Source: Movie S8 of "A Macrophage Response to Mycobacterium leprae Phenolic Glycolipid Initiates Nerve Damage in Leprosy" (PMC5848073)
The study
The authors use transparent zebrafish larvae, which do not yet have adaptive immunity, to study early interactions of leprosy-related mycobacteria with macrophages and nerves. They compare Mycobacterium leprae, wild-type M. marinum, and M. marinum engineered to make the M. leprae surface lipid PGL-1.

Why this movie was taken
It is the M. marinum:PGL-1 case in a set of comparable movies that also covers uninjected larvae and injections of PBS, M. leprae and M. marinum. An mbp:eGFP-CAAX;mpeg1:Brainbow larva, 4 days post-fertilization, was injected in the spinal cord with about 100 colony-forming units and filmed by confocal microscopy. Green is the myelinating membrane of glia, shown as fluorescence; red is macrophages, shown as computer-rendered surfaces; cyan is the bacteria. Single panel. A circle, where drawn, marks the injection site. The printed clock runs from 0:00:00 to 11:55:07 (h:min:s, relative time). Scale bar 10 µm.

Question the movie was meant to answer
How do macrophages behave, in number, shape, movement and position relative to the myelin and the bacteria, during about 12 h after injection?

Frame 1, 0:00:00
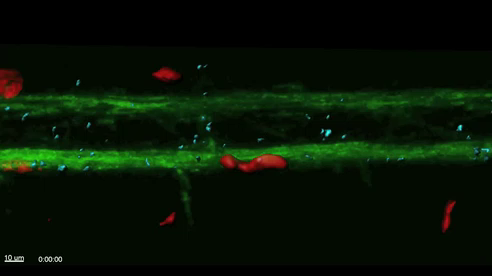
The spinal cord of this transparent larva is being wrapped in myelin: oligodendrocytes inside the cord, and Schwann cells on nerves outside it, spiral membrane around axons to speed conduction. The mbp-driven membrane reporter outlines two longitudinal tracts, probably dorsal and ventral, with the ventral one brighter. The unlabelled space between them should hold mostly neuronal cell bodies. A thin myelinated branch leaving the ventral tract is probably a motor root.

Macrophages patrol such tissue, engulfing debris and microbes. With no adaptive immunity yet, they are a main early defence. The experiment asks whether giving M. marinum the M. leprae lipid PGL-1 changes how many macrophages come, how they move and shape themselves, and whether they settle on myelin.

At the start, bacteria are already dispersed as single rods or small clumps between the tracts and along the ventral one, and a few lie outside the cord. Macrophages are few. A lobed, elongated body, one cell or several touching, lies along the ventral tract, and a flatter one sits farther along it. Others are dorsal to the cord or in tissue ventral to it. Both tracts look largely continuous. Most bacteria have no macrophage beside them, although rendered surfaces could hide any already engulfed.

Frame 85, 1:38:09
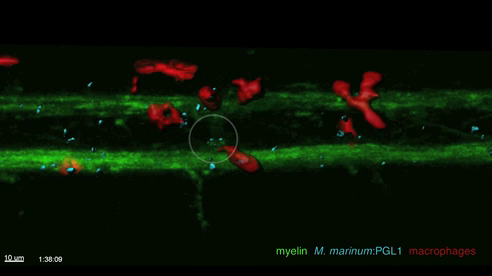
Macrophages are converging on the injected cord and beginning to handle bacteria. Within half an hour one curls around bacteria on the ventral tract at the injection site. By 0:49 a larger branched mass, probably more than one cell, surrounds them. It then gives way to a compact body that stays there through 1:38. From 0:42 bacterial signal lies inside its outline and shifts several micrometres with it as it changes shape, which fits phagocytosis, though a projection cannot prove uptake.

A second macrophage comes down from dorsal tissue onto the dorsal tract, becoming cupped or ring-shaped near bacteria. By 1:38 others are beside bacterial clumps between the tracts, and a strongly branched one spans the dorsal tract. Macrophages ventral to the cord come and go, suggesting patrol, whereas the flat one along the ventral tract shifts roughly 15 µm in the first half hour, then barely moves, and now overlaps a bacterium.

Wound signals and bacterial products could both attract them. In the comparable PBS-injected larva macrophages also gather at the wound within two hours, so injury alone may explain much of this early arrival. Macrophages now touch myelin, but both tracts remain largely continuous, and many scattered bacteria still have no macrophage beside them.

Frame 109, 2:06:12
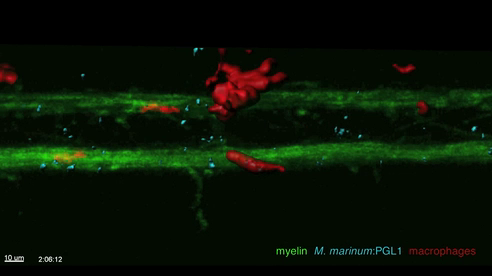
Macrophages are gathering where the dorsal tract passes above the injection site, while their contacts with bacteria elsewhere stay brief. Two bodies there become one lobed mass by 1:45, apparently with others joining from dorsal tissue, and by 2:06 it is larger and branched. It is probably several cells in contact, drawn by wound signals, bacteria or each other's chemokines; the rendering cannot count them.

The ring-shaped macrophage leaves by 1:45 and the one at the clump farther along by 1:52, and another touches the injection-site bacteria at 1:59 and is gone by 2:06. Bacteria remain at each spot, so these macrophages probably sampled without clearing them. The flat one on the ventral tract no longer covers its bacterium, which weakens uptake there.

By contrast, the macrophage beside the injection site stays on the ventral tract and stretches along it, bacterial signal still overlapping it, consistent with an infected cell lodged against myelin. Another flattened one appears on the dorsal tract at 2:06. Neither tract shows a clear new break.

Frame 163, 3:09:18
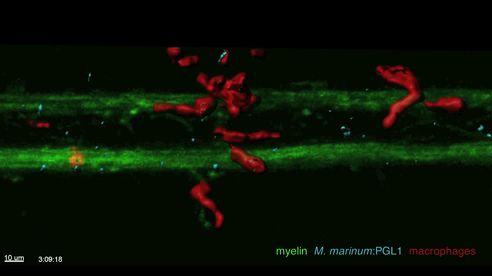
The macrophage cluster on the dorsal tract persists as a dynamic assembly, reshaping in every view, and macrophages from it or beside it now reach bacteria it had left alone. At 2:55 a process or cell extends from it toward the ventral tract. By 3:09 an elongated macrophage lies between the tracts, where several specks were visible and only about one remains exposed. Another stretches along the dorsal tract, overlapping bacteria that had been free beside the cluster. Uptake is possible, but the surfaces could simply be covering them. The column of bacteria left at the injection site has nevertheless thinned to a few small specks since the start, so brief visits may already be reducing them.

The macrophage on the ventral tract shortens yet stays put with bacterial signal inside its outline, strengthening the case for an infected, settled cell. The flat one farther along becomes compact beside bacteria. The flattened dorsal-tract cell is gone by 2:34, so its contact was transient.

Other macrophages still roam: some appear along the distant ventral tract, later ones at the dorsal tract, and one now overlies the probable motor root. Visible myelin remains continuous, so contact has caused no evident damage.

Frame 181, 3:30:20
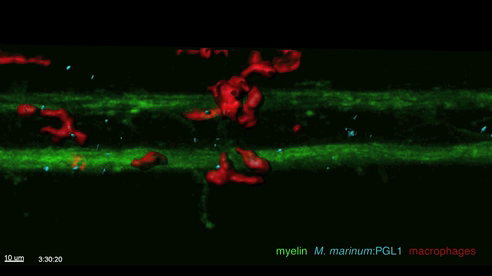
Macrophages are regrouping around bacteria on the ventral tract at the injection site, again without clearing them. By 3:16 the macrophages on the motor root and between the tracts are gone, and a lobed mass lies over the bacteria on the ventral tract. Those two probably moved in and touched, though the interval is too long to trace them. The mass branches around the bacteria at 3:23, then shrinks by 3:30 to one branched body with bacteria still at its edge. Several bacteria are visible again between the tracts, so the elongated macrophage there had only covered them.

The settled macrophage beside them changes shape but stays, and the dorsal cluster persists, extending toward dorsal tissue. Elsewhere, one macrophage descends from the dorsal tract into the cord, branching beside bacteria, and another appears on the ventral tract. Two farther along have left, leaving the bacterial clump there untouched. Crowding thus stays local while patrol continues; myelin remains continuous.

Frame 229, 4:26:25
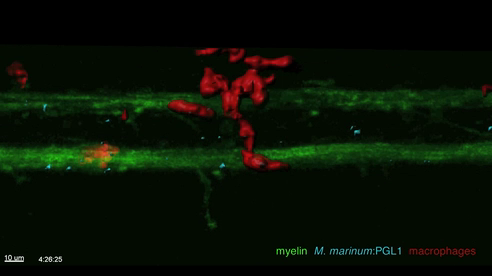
Macrophages from the dorsal cluster are extending into the cord and linking up with the settled, probably infected macrophage on the ventral tract. A lobe descends from the cluster by 4:05, nearly reaches that cell by 4:12, and forms an apparent chain to it by 4:26. In other M. marinum infections, infected macrophages send signals that draw more macrophages into granulomas, but over days (PMC524251); this could be an early version, though the chain may be transient or only overlap in projection.

Exposed bacteria are disappearing across the field, with only about a third of the starting specks visible by 4:12. Those left are as bright as before, so fading alone does not explain the loss; uptake probably contributes, even where macrophages were seen only passing. A few spots still draw repeated visits. The branched body at the ventral tract leaves them exposed at 3:44, a similar body is back by 3:58, and none remains at 4:26, when the clump is still there. An elongated macrophage now covers the bacterium beside the dorsal cluster.

Farther along, patchy macrophage signal spreads within the ventral tract near bacteria, probably a cell lying among or behind myelin. The tracts and probable motor root remain continuous.

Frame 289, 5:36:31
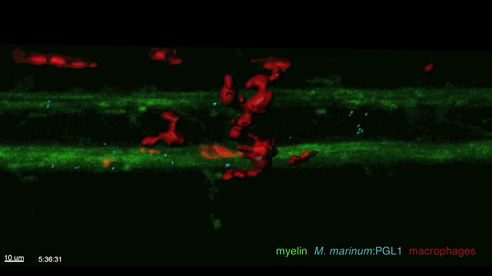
Macrophages are shifting from the dorsal cluster toward the settled, probably infected macrophage, which now looks like a second gathering point. The patchy macrophage farther along the ventral tract stretches toward it from 4:47 and abuts it by 5:08, covering roughly 60 µm at about 2 µm/min, a crawling pace. It probably moves among or behind myelinated axons, using the tract as a path. A small patch stays behind, so more than one cell may be involved, or the cell left a fragment.

Another macrophage appears beside the motor root at 5:01 and reaches the cord's ventral edge, while the settled cell enlarges, probably by contact with neighbours, and briefly reaches along the tract at 5:22. The chain to the dorsal cluster breaks and re-forms, so those links are loose. Chemokines from an infected cell could explain the convergence.

The bacteria beside this group remain uncleared, and the one beside the dorsal cluster is exposed again. Both tracts remain continuous but dimmer by roughly a quarter to a third than at the start. The motor root has dimmed about in step with them, so bleaching or focus fits the fading, yet it has also become patchier since the macrophage reached it; this is not evidence of damage by itself.

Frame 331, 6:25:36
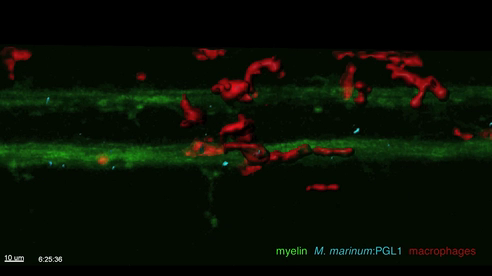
Macrophages at the second gathering point are now stretching along the ventral tract in both directions, around the settled, probably infected cell. On its far side, a short separate macrophage touches it by 5:50. Together they form a beaded chain that lengthens by 5:57, pulls back, and reaches out again to about 40 µm by 6:25, so it is probing, with myelin probably guiding its axis. On the other side, the macrophage among or behind the myelin lets go and rounds up at 5:43, then spreads back into contact by 6:25, so adhesion here is reversible.

The bridge to the dorsal cluster completes at 5:57 and breaks again. More macrophages enter dorsal tissue farther along, and one lies on the dorsal tract by 6:18, near where two bacterial specks are no longer visible; uptake or masking could explain this. The clump between the tracts persists but has shrunk to roughly a third of its first size, so bacteria are being lost from it piecemeal.

The motor root is still traceable, which weakens the suspicion of damage; myelin beneath the crowded cells cannot be judged.

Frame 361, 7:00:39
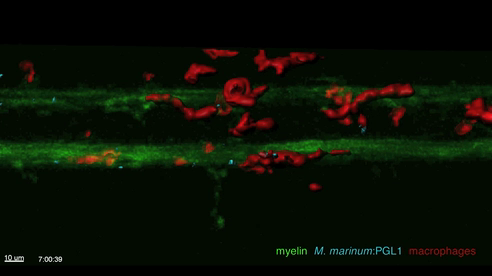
The macrophages around the settled, probably infected cell pull together and then spread along the ventral tract again, so the group stays anchored while its arms probe. The far-side chain is withdrawn by 6:32 and the group stays compact until 6:46. It reaches out again by 6:53 and spans nearly 60 µm along the tract by 7:00. Bacterial signal stays with it and now shows as separate specks. The bacteria could be shared among touching cells, or simply less masked as the cells flatten.

The macrophage among or behind the myelin has left by 6:32, so that renewed contact was brief. Another macrophage crosses from the dorsal tract to the distant ventral tract between 6:39 and 6:53. By 7:00 patchy signal spreads there, probably as it joins the small cell already within the myelin.

The dorsal cluster breaks up and re-forms as a ring-shaped body, exchanging cells with dorsal tissue. Macrophages also gather at the clump between the tracts, which looks more dispersed but remains, as do bacteria beside the settled group. Visible myelin and the motor root persist.

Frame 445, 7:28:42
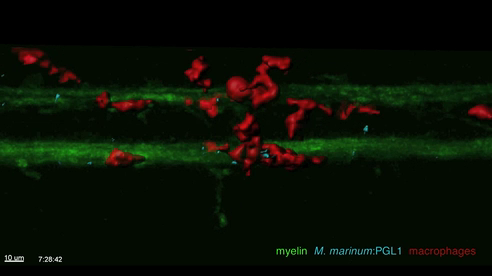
A macrophage on the distant ventral tract now appears to engulf a bacterium lying against the myelin. Through 7:00 a free bacterium sits at the tract's ventral edge while patchy macrophage signal spreads toward it. By 7:07 the patch gives way to a solid, branched macrophage, probably the same cell emerging, which curls onto that spot; the bacterium is no longer visible, and the movie's arrow points there. It does not reappear at that place by 7:28, when the cell is compact and tapered, so uptake is likely, though masking is possible. The dark notch in the curl matches the shadow the rendered surface casts. Between the arms the myelin is as bright as its surroundings, so nothing suggests myelin was removed.

The settled group withdraws its long arm by 7:07 and meets a macrophage from between the tracts. By 7:28 a branched body stands on its near side, close to bacteria that remain visible. The dorsal cluster becomes a rounded cell plus a curled one. Macrophages leave the clump between the tracts, so that gathering was another visit without full clearance. The motor root persists.

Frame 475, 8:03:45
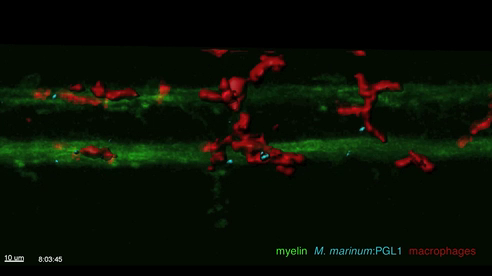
The macrophage on the distant ventral tract now carries bacterial signal, supporting the uptake suspected at 7:07. A speck appears inside its outline at 7:35 and stays with it as it curls into a ring at 7:49. A second free bacterium beside it is gone by 7:49. As the cell stretches at 7:56 a speck lies at its extended end, and by 8:03 one remains there as it compacts, while a free bacterium nearby keeps its place. Myelin the cell uncovers is as bright as before, so contact leaves no visible gap. Others line the dorsal tract, with patchy signal suggesting cells among the myelin.

At the injection site, a cell from the dorsal cluster descends by 7:35, restoring the bridge to the settled group, which breaks at 7:49 and partly re-forms. The group's long arm peaks at 7:49, then shortens, while bacterial signal stays with it.

Recruitment widens on the opposite side: a branched macrophage spans the dorsal tract and reaches the remaining clump by 8:03, while another crawls from ventral tissue to the cord.

The motor root looks beaded, as it has for about three hours; its brightness relative to the dimming tracts is only slightly lower, so new fragmentation is not shown.

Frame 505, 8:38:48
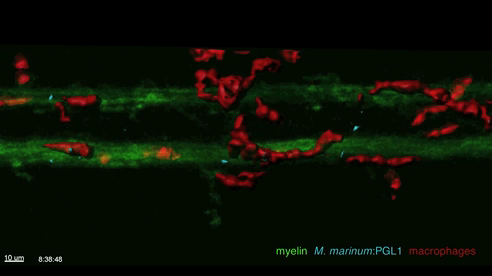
Macrophages are now assembling a third gathering point on the far dorsal tract, where few bacteria are visible, so chemokines from one another or tissue signals may matter as much as microbes. The branched cell that reached the clump pulls back by 8:10, leaving the bacteria uncleared. It or its neighbours then stretch along the tract and meet others by 8:31, including one descending from dorsal tissue. Below, the macrophage at the cord's ventral edge flattens along it, and another approaches.

The settled group stays put and from 8:31 to 8:38 extends its long arm roughly 20 µm, nearly 3 µm/min. Its bacteria become mostly hidden, consistent with but not proving uptake.

The macrophage on the distant ventral tract turns patchy by 8:17, with two bacterial specks in it. It is solid again by 8:38, after carrying signal about 10 µm away from the injection site since 8:24 while a free bacterium nearby has not moved. It probably slips among myelinated axons and re-emerges with its cargo, leaving no evident gap. Another patchy cell nears it.

The motor root stays faint but traceable without clear further loss; a macrophage now lies beside its origin.

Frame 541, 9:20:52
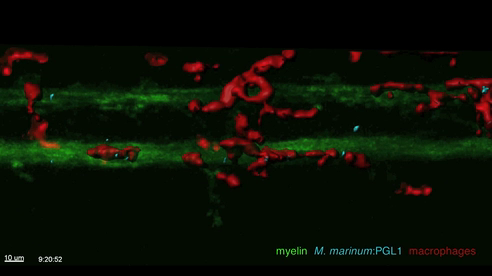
The bacteria-bearing macrophage is now crawling along the ventral tract with its cargo, this movie's clearest view of an infected cell on the move. It lies farthest from the injection site at 8:38, crawls about 30 µm toward it by 8:59, then drifts partway back. Bacterial signal goes with it, shifting about 25 µm by 9:06. At 9:20 two specks overlap the cell, those it held at 8:38 are gone from their old position, and a free bacterium nearby has not moved. The patchy cell slips past it among the myelin and heads the other way. An infected cell that still crawls could spread bacteria along the tract.

The settled group stays put with its bacteria. Its arm shortens by 8:45, links to the macrophage farther along by 8:59, separates, and re-forms the chain by 9:20, touching a free bacterium.

The dorsal cluster again opens into a ring. At the third gathering point, bacterial signal appears at 9:20, brought in or unmasked, so microbes may matter there after all. The reduced clump between the tracts remains, and visible myelin and the faint motor root show no new loss.

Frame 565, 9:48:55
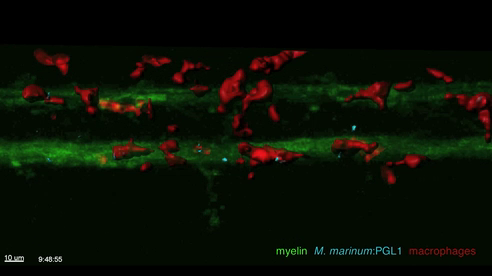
The bacteria-bearing macrophage on the distant ventral tract keeps its cargo as it moves, strengthening the case for uptake. Its bacterial specks shift about 10 µm away from the injection site by 9:34, then return with it, while a free bacterium nearby stays put. At 9:41 it reaches a neighbour nearer the injection site, and by 9:48 it has let go, so bacteria had a chance to pass between cells, though no transfer is visible.

Macrophages farther along now gather on the dorsal tract, and by 9:48 patchy signal mixes with myelin there, probably a cell crawling among the sheaths. Another small, patchy macrophage near the motor root's origin overlaps bacterial specks.

The settled group retracts its long arm, extends it again at 9:41, then compacts around its bacteria. A neighbouring bacterium is left exposed, as is the clump between the tracts. On the opposite side, a macrophage moves from the cord's ventral edge onto the tract and touches a bacterium. Visible myelin shows no new gap, and the motor root remains faint.

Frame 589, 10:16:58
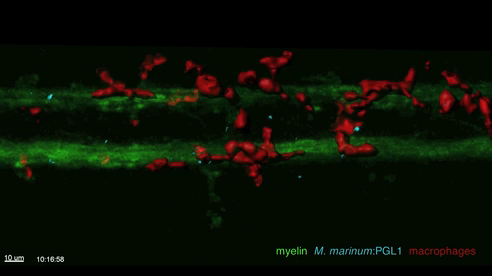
Macrophages are redistributing around the bacteria, and cells linking along the ventral tract may be moving them. The bacteria-bearing macrophage first edges away, then by 10:02 crawls back toward the injection site with specks still at its trailing end. By 10:09 it stretches out to the small patchy macrophage at the motor root's origin. At 10:16 several specks surround that small cell, while none show in the elongated macrophage behind it. Transfer, release or simple unmasking could each explain this.

The settled group opens into an arch, then sends arms along the tract, dorsally and ventrally. Its bacterial signal disappears from its outline, and a speck now lies ventral to the cord, so the group holds together without visible cargo. The dorsal bridge forms at 9:55 and soon breaks.

On the opposite side, macrophages line up from the dorsal to the ventral tract against the clump, which remains. Patchy signal shifts along dorsal myelin toward the dorsal cluster, leaving no evident gap.

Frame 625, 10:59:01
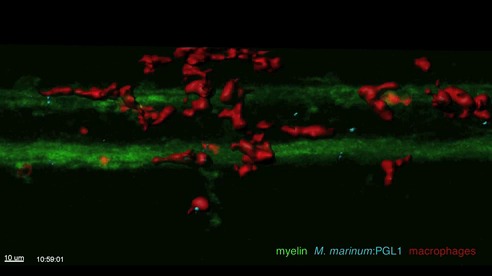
A macrophage beside the motor root outside the cord is now carrying a bacterium, so bacteria are being moved in the tissue around this nerve too. It appears at the root's outer part at 10:37 with a bacterial speck at its tip, then rounds up and shifts toward the cord but off the root by 10:59, the speck moving about 13 µm with it. It therefore passes the nerve rather than following it. The bacterium could be inside or stuck to its surface, and whether it came from the cord cannot be traced.

At the root's origin, macrophages link with the settled group and then part, leaving a few specks there; the settled group stays without visible cargo. On the opposite side, macrophages crowd the clump until 10:52 and then withdraw, another visit without full clearance, and one curls around a patchy cell among dorsal myelin.

Elsewhere on that tract, a patchy cell, if it is one cell, runs about 60 µm and returns at 4–5 µm/min, leaving myelin intact. Macrophages accumulate in dorsal tissue above the cluster, suggesting continued recruitment. The motor root shows no clear further loss.

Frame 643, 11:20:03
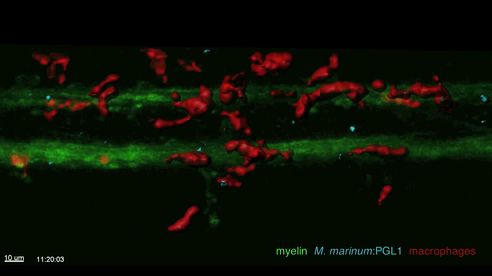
Infected macrophages are still moving cargo around the motor root, while others keep patrolling between the tracts. The macrophage beside the outer root holds its bacterial speck as it changes shape through 11:13, then elongates and shifts away from the root by 11:20 with no visible cargo. The bacterium may now be masked, shed or digested; one disappearance cannot prove killing. Another macrophage, just outside the cord near the root's origin, shows bacterial signal from 11:13 and flattens beside the settled group, which sends arms along the tract and dorsally but stays anchored.

On the opposite side, a macrophage appears to descend from the third gathering point, reach the ventral tract and crawl along it at about 5 µm/min, if it is one cell, ending beside a bacterium. Another leaves the clump between the tracts uncleared. The line of macrophages in dorsal tissue breaks up, so that accumulation was loose. Patchy signal spreads within distant ventral myelin; both tracts remain continuous and the root faint but traceable.

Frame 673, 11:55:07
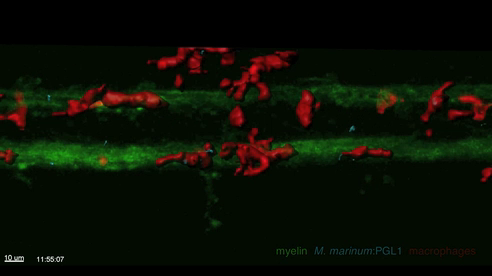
An infected macrophage appears to carry bacteria onto the cord. The cell just outside the root's origin moves onto the ventral tract by 11:34, its bacterial signal shifting with it about 23 µm at under 2 µm/min, then stays there through 11:55. Depth is unresolved, so it may lie over the myelin rather than in the cord.

The settled group briefly joins a chain nearly 90 µm long at 11:27, then parts, ending branched without visible cargo. Macrophages refill dorsal tissue above it and send branches to the dorsal tract, so recruitment persists. On the distant ventral tract, a patchy cell emerges toward the dorsal tract by 11:48.

After 12 h macrophages cover nearly four times their starting area, are still motile and often lie on myelin, while only about five exposed bacterial specks remain of nearly forty; the clump between the tracts has shrunk to one or two specks. Where the long dorsal macrophage withdrew, myelin looks mottled but continuous. Myelin signal is about a third lower than at the start, but it fades at least as much in the comparable PBS-injected larva, so the dimming is not evidence of demyelination. The mottling stays unexplained, and the root remains faint.

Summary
Macrophages enter the injected cord, touch myelin and bacteria, and form local gatherings while patrol continues. At 0:00 a few macrophages lie among nearly forty bacterial specks and two largely continuous myelinated tracts. By 0:42 one on the ventral tract holds bacterial signal; by 1:38 others converge, and by 2:06 they cluster on the dorsal tract. Around 4:26–5:36 the settled, probably infected macrophage becomes a second gathering point. Its neighbours repeatedly link, separate and probe along the myelin, and by 8:38 a third group assembles on the dorsal tract.

Exposed bacteria fall to about a third by 4:12 and about five specks at the end. The remaining specks keep their brightness, so uptake probably contributes, alongside masking or killing. At 7:07 a macrophage curls onto a bacterium against the ventral tract, which disappears. The cell carries specks from 7:35 and shuttles with them along the tract until about 10:02. Others move with specks near the motor root (10:37–11:13) and onto the ventral tract by 11:34. Both tracts remain continuous but dimmer, with mottled dorsal myelin and a faint, beaded motor root.

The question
Macrophages become more numerous: their rendered area rises nearly fourfold, mostly by about 9:20, and stays high, although surfaces merge or split cells and prevent an exact count. They switch between rounded, branched, ring-like and elongated shapes. Some crawl at roughly 2–5 µm/min while a group on the ventral tract stays anchored. They gather on both tracts and take up or carry bacteria, yet leave a shrunken clump between the tracts.

The comparable movies help. After PBS, macrophages gather within two to three hours but fall back to the starting level by about 4.5 h, so a wound can explain early arrival but not obviously the late crowd. In an uninjected larva a macrophage crawls along a myelinated tract, so that path needs no infection. Exposed bacteria also fall steeply with M. leprae and M. marinum, where macrophage area later declines instead. With one larva per condition, differing starting numbers and different renderings, the movie cannot show that PGL-1 causes the lasting crowd, or that myelin is damaged, without replicates and myelin ultrastructure.

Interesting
1. The motor root turns from a fairly continuous strand to a patchy one around 4:54–5:15, about when a macrophage lies beside it, and stays beaded to 11:55. Its brightness relative to the tracts hardly changes, and myelin also fades after PBS, so bleaching or focus may explain much of this. Confidence in injury is low. Test with axon and myelin reporters, macrophage depletion and electron microscopy.

2. One macrophage apparently engulfs bacteria on myelin (7:07–7:56) and then moves them up to about 25 µm back and forth while a free neighbour stays fixed. This could spread infection along a tract. Confidence is fairly high for co-movement, moderate for uptake and low for spread, since no transfer is seen. Test with raw membrane volumes, photoconverted macrophages and photoconvertible bacteria.

3. The macrophage crowd persists when few bacteria are exposed, and the ventral group stays anchored after its visible bacteria disappear at about 10:09. Hidden infected cells, myelin or neighbouring-cell signals may hold them. Confidence is low to moderate. Test with unrendered stacks, more larvae per strain, sterile laser wounds and chemokine-receptor mutants.

